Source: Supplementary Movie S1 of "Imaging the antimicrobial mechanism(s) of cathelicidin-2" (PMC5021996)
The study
The authors use live confocal imaging, electron microscopy and binding assays to study how the chicken host defence peptide cathelicidin-2 (CATH-2) acts on the bacterium Escherichia coli.

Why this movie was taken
It follows one representative cell of E. coli strain 506 (smooth LPS), from a mid-logarithmic culture, held in low-melting agarose under HEPES buffer. Propidium iodide (PI, 5.1 µM) was already in the buffer; FITC-labelled CATH-2 (0.9 µM final) was added after recording started. Four panels of the same field are stacked, with labels below each: FITC CATH-2 (green, where the peptide is), propidium iodide (red, a permeability marker used to report whether the cytosolic membrane lets the dye in), DIC (transmitted light, cell outline), and Custom (merged channels). The paper's snapshots of a single dividing cell cover a 6 min period; no clock is printed and the frame interval is not stated. Scale bars 1 µm.

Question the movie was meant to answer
Where in the cell is the peptide signal over time, and does the PI signal change, when and where, relative to it?

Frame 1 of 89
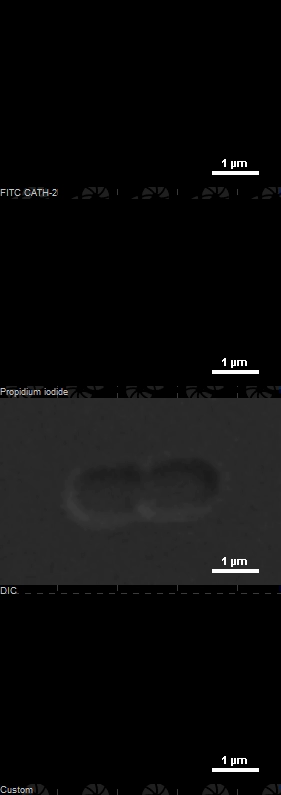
A single E. coli cell is caught in division: its outline pinches at midcell, where the divisome (the FtsZ ring and septal wall enzymes) normally draws the envelope inward to make two daughters. Each half is still joined to its sister, and the whole cell is a little over 3 µm long. Whether the cytoplasm is already partitioned cannot be told from DIC.

The envelope has three layers. The outer membrane carries negatively charged LPS, here with full O-antigen chains (smooth); beneath it lie the thin peptidoglycan wall in the periplasm and then the cytosolic membrane, which holds the proton gradient and keeps the cytoplasm in. CATH-2 is cationic, so it should be drawn to LPS first and, if it gets through, to the inner membrane and to anionic targets such as DNA, RNA and ribosomes. PI, already in the buffer, is normally kept out by the cytosolic membrane and brightens when it binds nucleic acids, so the experiment can compare peptide arrival with loss of that barrier.

At present the cell shows neither signal. Absent FITC fits peptide not yet added or not yet arrived, and absent PI despite available dye indicates a cytosolic membrane still excluding it, within the display's sensitivity. The smooth, full outline agrees with an intact cell.

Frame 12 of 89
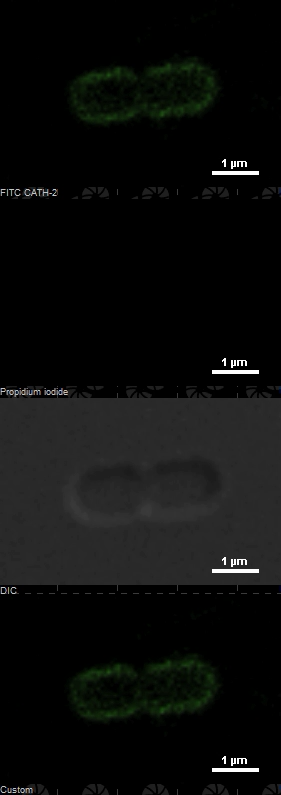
CATH-2 has reached the cell and is collecting on its envelope, while the cytosolic membrane still keeps PI out. A brief disturbance of the scan at frame 4 probably marks the peptide being added. FITC is barely detectable at frame 5 and outlines both halves by frame 6, so binding takes only seconds, at about 4 s per frame on the clock of the paper's second movie, which shows this same cell. It then strengthens more gradually through frame 12. It follows the side walls and poles, leaving the interior much dimmer, and the surrounding buffer stays near black, so the cell is concentrating peptide from a dilute solution.

Binding of the cationic peptide to anionic LPS is the likely first step; CATH-2 binds LPS directly in vitro (PMC6423055). The outer and cytosolic membranes lie too close together for confocal to separate, however, so some peptide may already be deeper in the envelope. The faint inner speckle is somewhat stronger in one daughter although both rims are equally bright. That could be early entry or only out-of-focus surface signal. The constriction shows no enrichment, and no labelled septum crosses midcell.

With PI still undetectable and the DIC outline unchanged, peptide binding clearly precedes any PI-detectable permeabilisation; smaller leaks or loss of membrane potential would not show here.

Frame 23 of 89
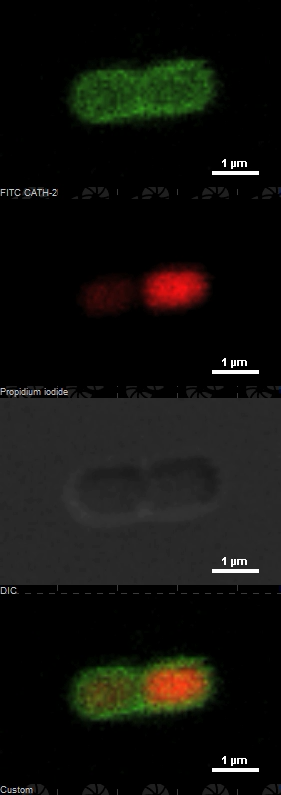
CATH-2 has now breached the cytosolic membrane, one daughter at a time. PI first appears in one daughter at frame 17, about 48 s after the first peptide signal, and brightens steadily there. Its sister stays dark until a trace at frames 20–21, some 12–16 s later, and is clearly but weakly stained by frame 23. A dye this small should cross an open midcell quickly, so the delay, together with the PI-poor gap at the constriction, suggests the cytoplasms are already separated by a closed or nearly closed septum, which DIC could not settle earlier. The sister's first trace at frame 21 lies in the half nearest the septum, however, and evens out by frame 22. Its barrier may therefore have failed first at or near midcell, or a little dye may have leaked through from the other side, with binding to nucleic acids slowing its spread.

Peptide follows the same order but does not strictly wait for PI. In the first daughter, interior FITC rises together with PI. In the sister it climbs from about a third to nearly two-thirds of rim brightness between frames 17 and 20, before PI is more than a trace, and fills in by about frame 23. CATH-2 may therefore slip in ahead of a PI-sized breach, or come from the leaking sister, and then bind anionic cytoplasmic targets such as nucleic acids or ribosomes. FITC also now bridges midcell, perhaps on septal membrane. The DIC outline persists, so the cell is permeabilised without visible bursting.

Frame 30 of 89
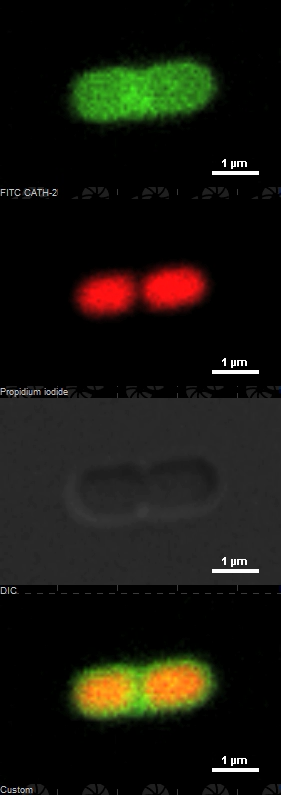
The second daughter's cytosolic membrane has now failed as fully as its sister's, so neither half still excludes PI. Its PI climbs through every frame from the weak staining at 23 and nearly matches the first daughter by frame 30. The first daughter approaches the display's ceiling, so its later uptake cannot be judged. The second daughter gains dye almost as fast as the first did, and the PI-poor gap persists. This favours a separate breach of its own membrane over leakage through the septum. Its even filling says little by itself, because a small dye could cross one daughter between frames about 4 s apart.

CATH-2 keeps accumulating throughout the cell, so permeabilisation has not ended its binding; intracellular anionic targets probably add sites. From about frame 24 peptide is brightest at the constriction, where PI is weakest. That fits binding to the paired septal membranes: cardiolipin is enriched at bacterial septa (PMC5587548), and CATH-2 binds it (PMC5663982). Energy transfer from FITC to PI could also dim peptide elsewhere. In line with that, from about frame 25 FITC is brighter in the second daughter than in the more PI-loaded first one, though unequal peptide uptake would look the same. DIC still shows a persisting outline without bursting.

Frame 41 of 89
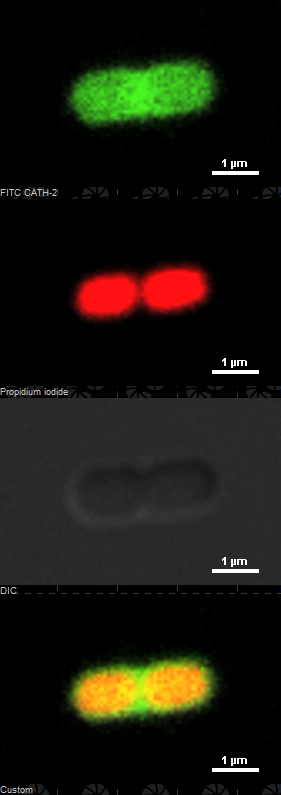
Both daughters are now fully permeabilised and keep loading dye and peptide, with no new stage of damage visible. PI in the later daughter catches up with its sister by about frames 34–35. Both are then at the display's ceiling, so any further uptake, or a true plateau as nucleic-acid sites fill, cannot be read. Between them, PI at the centre of the constriction about doubles, to roughly three-quarters of that ceiling, so dye is still accumulating. Brighter signal blurring inward could account for much of this, so it is no evidence that the septum has opened.

CATH-2 still accumulates, but more slowly. FITC rises by about a quarter in both cell bodies and stays strongest at the constriction, where the brightest part now reaches its own display limit. The second daughter's earlier lead in FITC shrinks as its PI catches up, which again fits energy transfer to PI, or slower late loading of the first daughter. Since FITC rises while PI is also high, transfer is not outweighing peptide gain, though it could still exaggerate the midcell contrast.

PI remains confined within the peptide-labelled envelope, with no detectable halo outside, so the bulk of the nucleic acid appears retained. The persisting DIC outline agrees: the barrier has failed, but the wall probably still holds the cell's shape.

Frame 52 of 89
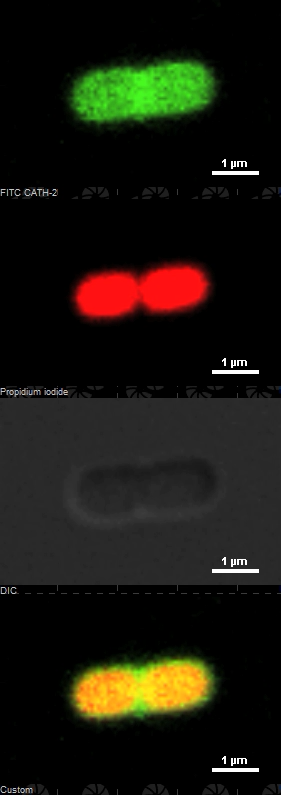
The permeabilised cell is reaching a near-steady state, with no new stage of damage. Peptide in the later daughter has stopped rising, while FITC in the first daughter gains a further 5–10% before both level off at about frames 47–50, roughly two minutes after the first breach. Accessible anionic sites are then probably close to filled or in balance with the peptide outside, although bleaching could mask slow further binding. Peptide remains strongest at the constriction, but part of that band sits at the display limit, so its flat signal does not prove that binding there has ended.

PI is at the display's ceiling in both cell bodies, but the gap between them keeps narrowing and is almost bridged by frame 52. Since only this unsaturated zone can still report a change, it suggests that PI is slowly accumulating on nucleic acids, with more signal blurring into midcell. Mixing through a damaged septum is possible but cannot be tested now that both sides are loaded.

The DIC outline shows no collapse, but the cell is now about 2% shorter than before the breach, and the constriction looks shallower rather than deeper. A small loss of turgor as solutes leak out would fit, as would altered optical contrast at midcell. In other work E. coli shortens when the cathelicidin LL-37 permeabilises its cytosolic membrane (PMC5509375).

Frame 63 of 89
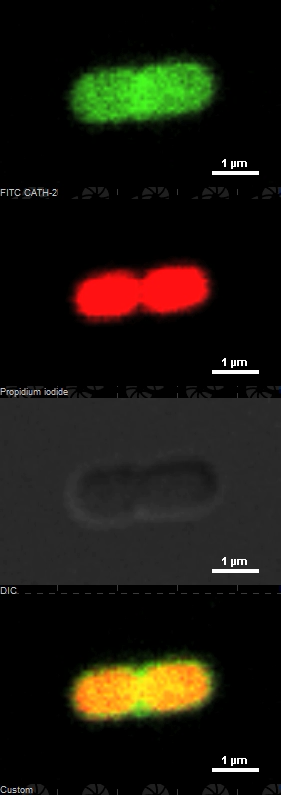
CATH-2 signal in the permeabilised cell has turned from plateau to slow decline, while both daughters remain loaded with peptide and dye and show no new damage. FITC in both cell bodies falls by about 6–8% between frames 52 and 63, and the envelope dims alongside. The fall is small but steadier than the frame-to-frame flicker. Bleaching, energy transfer to still-accumulating PI, or net loss of peptide could each explain it, so it is not by itself evidence of release. The constriction stays brightest and appears not to dim, but part of it is at the display limit, which would hide a similar fall.

PI remains at the display's ceiling in both daughters. The dim gap between them is now little more than a notch on each side of midcell, continuing the slow bridging without showing whether the septum has opened. The ragged PI edges from frame 61 to 63 look like slight movement during scanning rather than membrane blebs.

No PI spreads into the buffer and the DIC outline persists, so the envelope still holds the stained nucleic acid, probably because the peptidoglycan wall remains largely intact.

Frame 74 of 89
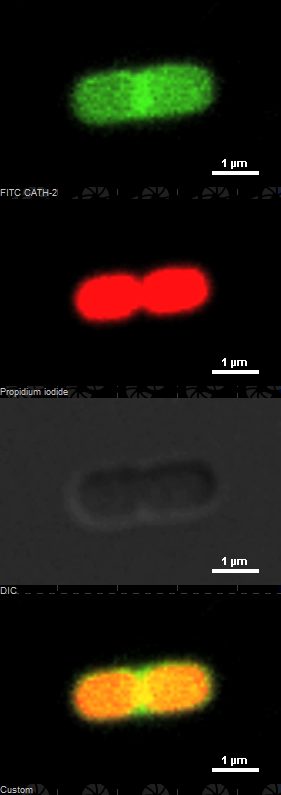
The permeabilised cell remains unlysed, with slow changes in both labels. CATH-2 signal falls by about a further 8% in both cell bodies, and the envelope alongside dims by about 5–6%. The midcell band therefore stands out more sharply by frame 74. That contrast is not a safe sign of selective loss, because the brightest part of the band lies at or near the display limit, which hides some dimming there. Bleaching could account for the whole decline; energy transfer to PI, displacement of peptide from nucleic acids by PI, or net loss of peptide are not excluded.

PI stays at the display's ceiling in the bodies, but the notches on each side of midcell go on filling, so the slow bridging continues. Dye is probably still accumulating on nucleic acids and blurring into the constriction. The ragged PI edges are gone from frame 66 on, which supports movement during scanning rather than blebbing.

The DIC outline persists, now about 3% shorter than before the breach, which fits a slight loss of turgor rather than collapse. No PI halo appears, so the envelope still retains the stained nucleic acid.

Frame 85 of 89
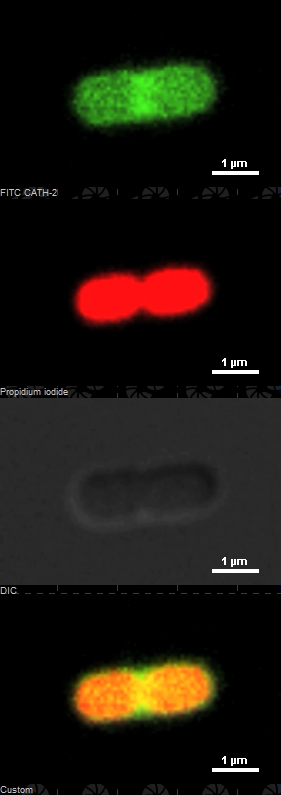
The permeabilised cell does not change state: both daughters stay loaded with PI and peptide, and no lysis follows. CATH-2 signal keeps drifting down, by about 5–7% in the cell bodies between frames 74 and 85, a trend that exceeds the flicker between frames. The constriction remains brightest, but it now dims by about 6% as well, once its signal has come off the display limit. Peptide signal is therefore falling everywhere in similar proportion, which favours a general cause such as bleaching and gives no support to selective loss or quenching in the cytoplasm. Since the plateau the later-breached daughter has dimmed more than its sister, roughly 23% against 16%, so uniform bleaching may not be the whole story.

PI stays at the display's ceiling in the bodies, so slow uptake or loss there would be hidden, but the midcell notches still fill slightly, which suggests that dye is being gained rather than lost. Its sharp boundary and the persisting DIC outline show that most of the stained nucleic acid is still held in, probably by the peptidoglycan wall and the remaining envelope. Smaller molecules such as ions and metabolites have probably leaked out, but neither dye reports them. Lasting loss of the barrier therefore has not required the cell to burst.

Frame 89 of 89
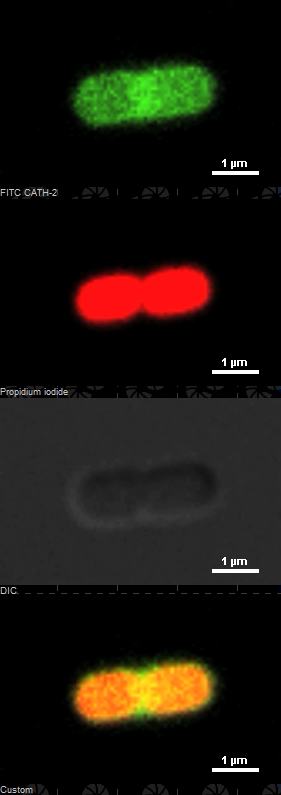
The permeabilised cell ends the recording in the same state: both daughters hold PI and CATH-2, the DIC outline persists, and no lysis follows. The peptide band at midcell looks slightly broader and more mottled in the last frame, but this is no more than flicker. Over these few frames the cell bodies show no clear further fall in FITC. The cell is now about 3–4% shorter and slightly narrower than before the breach, with a shallower constriction, which probably reflects lost turgor, although altered optical contrast could contribute.

Across the movie, CATH-2 coats the envelope for about 48 s while PI is still excluded, then fills the first daughter as it admits PI and begins to enter the second slightly before PI is evident there. This order fits surface binding followed by breach of the cytosolic membrane and peptide entry, with the two daughters probably failing separately. The lasting midcell enrichment appears only after the first breach, so the septum is not shown to be where permeabilisation starts, although the second daughter's first PI lay toward it. Lasting loss of the barrier probably makes recovery unlikely, but PI reports permeability rather than death, and this is one cell.

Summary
The Gram-negative envelope layers an anionic LPS outer membrane, a peptidoglycan wall and a cytosolic membrane, which normally excludes PI. Cationic CATH-2 probably binds LPS first, crosses to the cytosolic membrane and, once that fails, reaches anionic targets inside. This movie prints no clock, but the paper's second movie shows the same cell with one, giving about 4 s per frame and 5.9 min in all.

At frame 1 a dividing cell shows neither signal. CATH-2 is barely detectable at frame 5, outlines the envelope by frame 6 and strengthens through frame 12 while PI is still excluded. PI enters one daughter at frame 17, about 48 s after the first peptide signal, and its sister at frames 20–21. Peptide fills the first daughter by frames 19–21 and the second by about frame 23. Midcell becomes the brightest site for peptide from about frame 24. PI nearly matches between daughters by frame 30 and both reach the display's ceiling by frames 34–35, while PI at midcell goes on rising slowly to the end. Peptide gain stops by about frames 47–50, and FITC in the cell bodies then falls by roughly a fifth. The cell shortens by about 3–4% and its constriction becomes shallower, but it has not visibly lysed by frame 89, so this permeabilisation did not require bursting.

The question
The movie answers this clearly for the order of events in this cell, and partly for location and mechanism. CATH-2 lies along the envelope first (frames 6–16), with PI undetectable. PI then rises in one daughter from frame 17 and in the other from frames 20–21. Interior peptide rises together with PI in the first daughter, but starts about three frames ahead of detectable PI in the second. Peptide later occupies both cell bodies and is strongest at midcell (frames 24–89), whereas PI fills the bodies and is weakest at midcell.

Confocal cannot separate the two membranes, so which one holds the early peptide is unresolved. Whether peptide entry precedes the breach is also not settled, because PI below the display's floor would be missed. Saturated PI hides later uptake in the bodies. One cell cannot show how typical this is, but in the second movie all three constricted cells, including this one, admit PI in one half first.

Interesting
1. The daughters lose their barrier separately, about 12–16 s apart here and more than a minute apart in another dividing cell of the second movie. Their cytoplasms were probably already divided, so each membrane failed on its own. I am fairly confident, although the second daughter's first PI lay toward the septum, so slight leakage through it is possible. Photobleaching cytoplasmic GFP in one half before adding peptide, then watching for exchange, would test this. The two unconstricted cells in that movie admit PI last, which fits LL-37 work in which septating E. coli are attacked earlier (PMC5509375), but five cells are too few to be sure.

2. Peptide concentrates at midcell only after the first breach. It may bind paired septal membranes or their cardiolipin, which CATH-2 binds in vitro (PMC5663982), once it has access from inside. The enrichment is clear in the FITC channel, but its cause is uncertain, because energy transfer to PI could dim the bodies; the PI-richer daughter is indeed the dimmer one in FITC at frames 25–35. Useful tests are omitting PI, using a different fluorophore and comparing cardiolipin-deficient mutants.

3. FITC declines after about frame 50. The band at midcell seems spared at first, but it was partly at the display limit, and it dims in similar proportion once below it, so selective loss from the cytoplasm is not shown. In the second movie, cells that admit PI later are still gaining FITC while this one is losing it, so a general fall in illumination or focus is unlikely. Bleaching once uptake ends, quenching by PI or loss of peptide all remain possible. Varying the PI dose and laser exposure, with FITC lifetime imaging, would separate these.

